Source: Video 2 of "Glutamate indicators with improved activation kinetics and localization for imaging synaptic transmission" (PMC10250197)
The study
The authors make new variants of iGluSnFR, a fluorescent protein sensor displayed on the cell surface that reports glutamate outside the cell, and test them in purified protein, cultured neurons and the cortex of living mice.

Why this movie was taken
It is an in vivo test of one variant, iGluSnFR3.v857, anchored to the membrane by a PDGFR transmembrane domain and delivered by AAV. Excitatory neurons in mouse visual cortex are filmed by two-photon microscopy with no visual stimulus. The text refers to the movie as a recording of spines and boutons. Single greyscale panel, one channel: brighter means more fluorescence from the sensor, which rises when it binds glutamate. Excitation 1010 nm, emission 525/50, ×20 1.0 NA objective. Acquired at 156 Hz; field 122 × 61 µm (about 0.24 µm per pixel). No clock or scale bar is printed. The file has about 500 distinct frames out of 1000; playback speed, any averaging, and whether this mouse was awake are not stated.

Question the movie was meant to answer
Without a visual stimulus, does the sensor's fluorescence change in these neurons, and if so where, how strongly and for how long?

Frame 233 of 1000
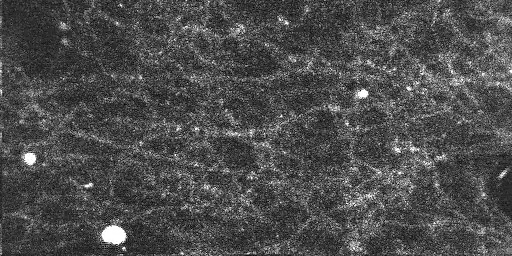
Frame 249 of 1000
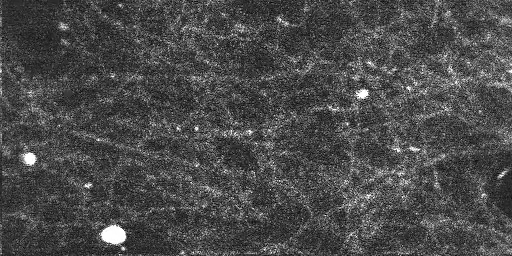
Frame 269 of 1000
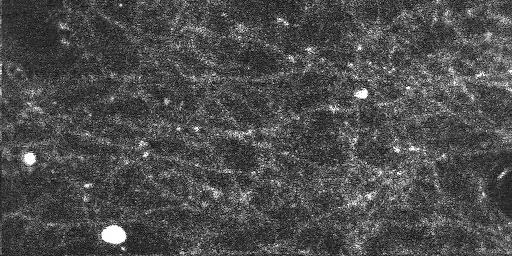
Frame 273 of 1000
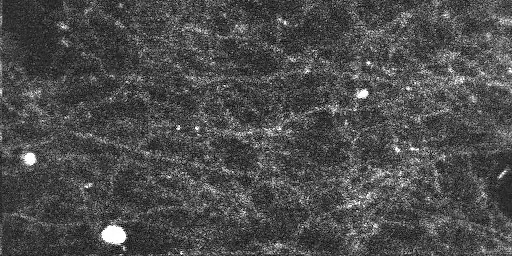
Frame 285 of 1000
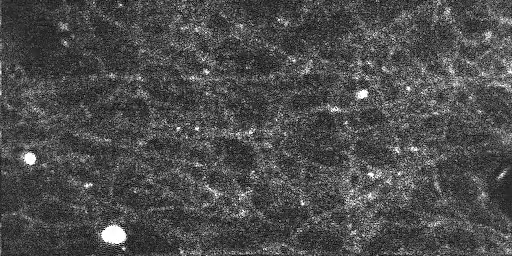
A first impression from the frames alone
Mesh dimming during silence suggests that pooled, unresolved glutamate contributes to the resting signal. Seen: the mesh falls to about 7 % below its usual level in the long silence and recovers in the same few images as the burst, although single flashes leave nothing measurable beyond 2 µm. Inference: many unresolved releases or a low ambient pool normally occupy some sensor, so baseline fluorescence itself tracks network activity. The dimming rate could then report how fast ambient glutamate clears. If so, response sizes measured against a fixed baseline would be biased by network state.

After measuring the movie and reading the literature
Cortical glutamate background dims when flashes pause
In one recording of mouse visual cortex, the whole labelled mesh dimmed by a few per cent in all five of the deepest pauses in visible glutamate flashes, which suggests that part of the resting glow is activity too small or blurred to be seen as flashes, though no test showed that the dimming is caused by glutamate.

The decisive tests are missing. No non-binding sensor, spiking block or uptake block exists for this movie, and no other movie of the paper contains network pauses. What follows is one field in one mouse.

Seen: cortical tissue here carries sparse flashes over a dense labelled mesh. Around frames 243-265 detected flashes fall from six to about one per image. The mesh loses 7-8 % of its offset-subtracted fluorescence at the deepest part, 4.3 % of raw grey, and is back by frame 269 with the flash burst. Masking flashes leaves most of the loss, and mesh that never flashes loses nearly as much. All 128 tiles fall, with scatter no larger than noise.

It recurs. In the five strictest flash-defined pauses the masked mesh fell in 5 of 5. Under a looser definition it fell in 10 of 11; never-flashing mesh fell in 9 of 11, and one pause brightened. Of seven mesh dips, six had fewer flashes than their surroundings. Flash count explains about a third of mesh variance, far above shifted controls.

Artefacts are unlikely, not excluded. The two largest blob rims do not follow the mesh as a gain change would, although several smaller ones partly do. Position and fine structure hold steady. There is no depth reference.

Inferred: a detected flash carries about 0.06 % of field light, but the mesh co-varies by about 0.5 % per detected flash. With about one synapse per cubic micrometre, an undetected majority of blurred releases is the simplest cause. A slower extracellular pool is possible: the mesh lags longer than flash decay predicts. But hidden release may itself decline gradually, and the fall is slower than recovery in only four of seven dips. The idea that the dimming reports clearance is therefore unsupported. The warning about a fixed baseline is fair but small, a few per cent.

Time is uncertain. Flashes fade in about one image, while Fig. 5 gives 27 ms, so an image probably spans about 30 ms and the long pause about a third of a second. That suits a Down state, but neither electrophysiology nor the mouse's state is known.

The paper text and figures opened do not report or plot it; Supplementary Note 1 anticipates poor spatial specificity for slow signals. The nearest work opened links iGluSnFR baseline to glutamate near plaques and under uptake block. What remains is a brief, pause-locked instance of a known kind.

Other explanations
1. A diffuse extracellular pool clearing more slowly than a flash fades: about 15 % as main cause. For: uniform dimming, long kernel, slow fall in the long dip. Against: fall is slower than recovery in only 4 of 7 dips; blur in dense labelling also gives uniformity; a gradual decline in hidden release gives the same fall.
2. Laser or detector gain: about 4 %. Against: rims of the two largest blobs have slopes 0.00 and 0.26, not 1; dips follow flash counts. For: loss scales with brightness, and six smaller rims have slopes 0.30-1.07; these may hold sensor or overlying mesh, and the rims are slightly clipped.
3. Axial movement: about 5 %. Against: fine structure unchanged, no lateral shift, nearly all tiles fall. No z reference, so not excluded.
4. Haemodynamic, pH or autofluorescence change: about 3 %. Recovery in 2-4 images, near 30 ms each by inference, is too quick for blood.
5. Leakage of detected flashes into the mesh: a minor part only; masking removes about 11 % of the long dip.
The remaining few per cent is unassigned.

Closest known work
Nearest: PMC5114608 (opened, passages). Two-photon and widefield iGluSnFR in mouse cortex; larger spontaneous fluctuation near plaques goes with higher baseline fluorescence, and blocking uptake raises baseline. Same: baseline follows extracellular glutamate. Differs: chronic and plaque-linked; wild-type fields low and homogeneous. What is left as new: only that a baseline loss of a few per cent accompanies sub-second flash pauses in one field.
PMC12904790 (opened, passages): iGluSnFR4; addresses cross-talk in dense neuropil and analyses background pixels separately. No pause-locked dimming in passages read.
PMC7255799 (opened, passages): models multi-synapse iGluSnFR signals. No in vivo spontaneous baseline in passages read.
PMC10250197 (source, opened).
PMC7900541, PMC8417369 (abstracts only): Up/Down alternation; no glutamate imaging.
Widefield iGluSnFR work on spontaneous cortical activity exists to my knowledge but was not returned by checks.

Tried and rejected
Pure gain or laser drift: rejected on the two largest blob rims, but six smaller rims dim partly with the mesh and cannot serve as references. Lateral motion; defocus, made unlikely; flash leakage; chance alignment; noise-only flashes. Clearance rate from the fall: rejected, since hidden release may decline over the same images and falls vary from 2 to 7 images. A general slow-fall, fast-recovery rule: not supported, 4 of 7 dips. Per-pause rim values are too noisy to use singly. Row-parity structure in residual covariance limited a search for fine unresolved events. My first report said that dimming repeated in at least five pauses; the relaxed test adds one flat and one opposite case.

